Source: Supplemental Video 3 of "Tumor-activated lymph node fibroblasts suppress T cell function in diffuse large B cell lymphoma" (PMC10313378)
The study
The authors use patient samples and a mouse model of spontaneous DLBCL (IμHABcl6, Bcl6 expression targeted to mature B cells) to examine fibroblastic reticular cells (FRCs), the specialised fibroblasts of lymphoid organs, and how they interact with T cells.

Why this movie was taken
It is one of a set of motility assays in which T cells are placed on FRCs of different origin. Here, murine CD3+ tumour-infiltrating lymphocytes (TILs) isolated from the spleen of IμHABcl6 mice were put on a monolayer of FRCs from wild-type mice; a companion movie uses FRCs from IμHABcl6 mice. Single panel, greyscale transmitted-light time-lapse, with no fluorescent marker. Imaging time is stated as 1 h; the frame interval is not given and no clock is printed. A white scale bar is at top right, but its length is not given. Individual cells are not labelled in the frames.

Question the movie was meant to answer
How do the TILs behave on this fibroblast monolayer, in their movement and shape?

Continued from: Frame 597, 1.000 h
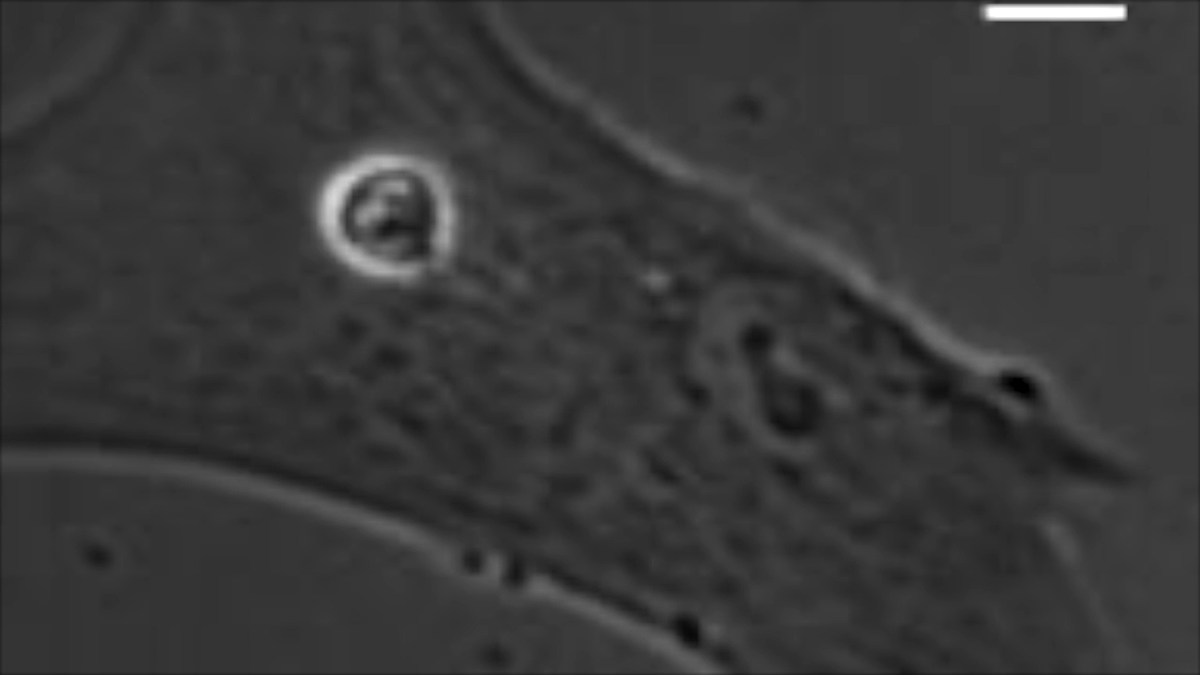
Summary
A wild-type FRC gives TILs an adhesive surface on which to crawl; actin protrusion, integrin grip and myosin contraction probably drive each step. At 0 h no definite TIL is visible. By 0.128 h a TIL has entered, strongly deformed. It rounds up near 0.178 h, recovers by 0.228 h, then probes and stalls with front and rear changing places. It reverses toward the FRC nucleus (0.419 h), probably with a second cell touching it, before reversing again and leaving (0.513–0.581 h). Near 0.61 h the FRC abruptly retracts one end as a TIL, possibly the same one, enters from that side. This TIL takes a step about one cell diameter long by 0.785 h, stretches with its rear anchored (0.812 h) and hauls in much of that rear by 0.832 h. By 0.966 h it has lost polarity, and it ends round at 1.000 h. Meanwhile, round cells pass over bare substrate, probably carried by flow. Times assume frames evenly spaced across the stated hour; on that basis the movie holds 120 distinct images about 30 seconds apart.

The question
TILs on wild-type FRCs are motile and change shape repeatedly: they switch among round, teardrop, lobed and stretched forms, with steps, pauses and reversals. The clearest evidence is the hand-mirror form at 0.334 h, the body-and-tail form at 0.419 h, the exit by 0.581 h, the return by 0.721 h, the anchored stretch at 0.812 h and the round cell at 1.000 h. The longest run is about four cell diameters in ten minutes (about 0.69–0.85 h). In the companion movie on IμHABcl6 FRCs, three TILs followed for 48–60 min stay round and move only about half to one and a half diameters over the FRC. That contrast favours an effect of FRC origin, but it rests on a few cells in one field each, chosen by the authors. Here only one or two TILs crawl, identity is lost out of view and the layer is not confluent. Absolute speed cannot be given, because the scale-bar length is not stated.

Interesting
First, the FRC itself moves. Between about 0.60 and 0.65 h its nucleus and far corner jump together by roughly 0.6 of a TIL diameter, leaving lines like retraction fibres, while its near margin spreads outward slowly for much of the hour. Loss of an adhesion under actomyosin tension is the likely cause. The TIL enters during the jump, but its involvement is unproven. Traction-force imaging with and without TILs, and with a myosin inhibitor, would test it.

Second, cells on bare substrate stay round, and brief contact with the FRC does not make them spread (0.581–0.597 h). On lymph node stromal monolayers, blocking LFA-1 stops T cells travelling but not polarising, whereas blocking Gαi stops both (PMC4865483). Missing chemokine signals may therefore explain the round shape better than missing LFA-1 adhesion alone; these cells may also be dying or unactivated. My confidence is low to moderate. Viability dye, flow-free chambers, pertussis toxin and LFA-1 blockade would separate these.

Third, a tethered rear knob stays put as the TIL stretches, then catches up faster than the body advances (0.812–0.832 h), and a stalk briefly reappears afterwards. Uropod release may therefore limit stepping. In T cells on ICAM-1, blocking calpain impairs LFA-1 release at the rear, draws out thin rear extensions and slows migration (PMC2994845). I am fairly confident the knob is cell rear, less so that it limits speed here. Actin and integrin reporters, with calpain or Rho-kinase inhibition, would test this.

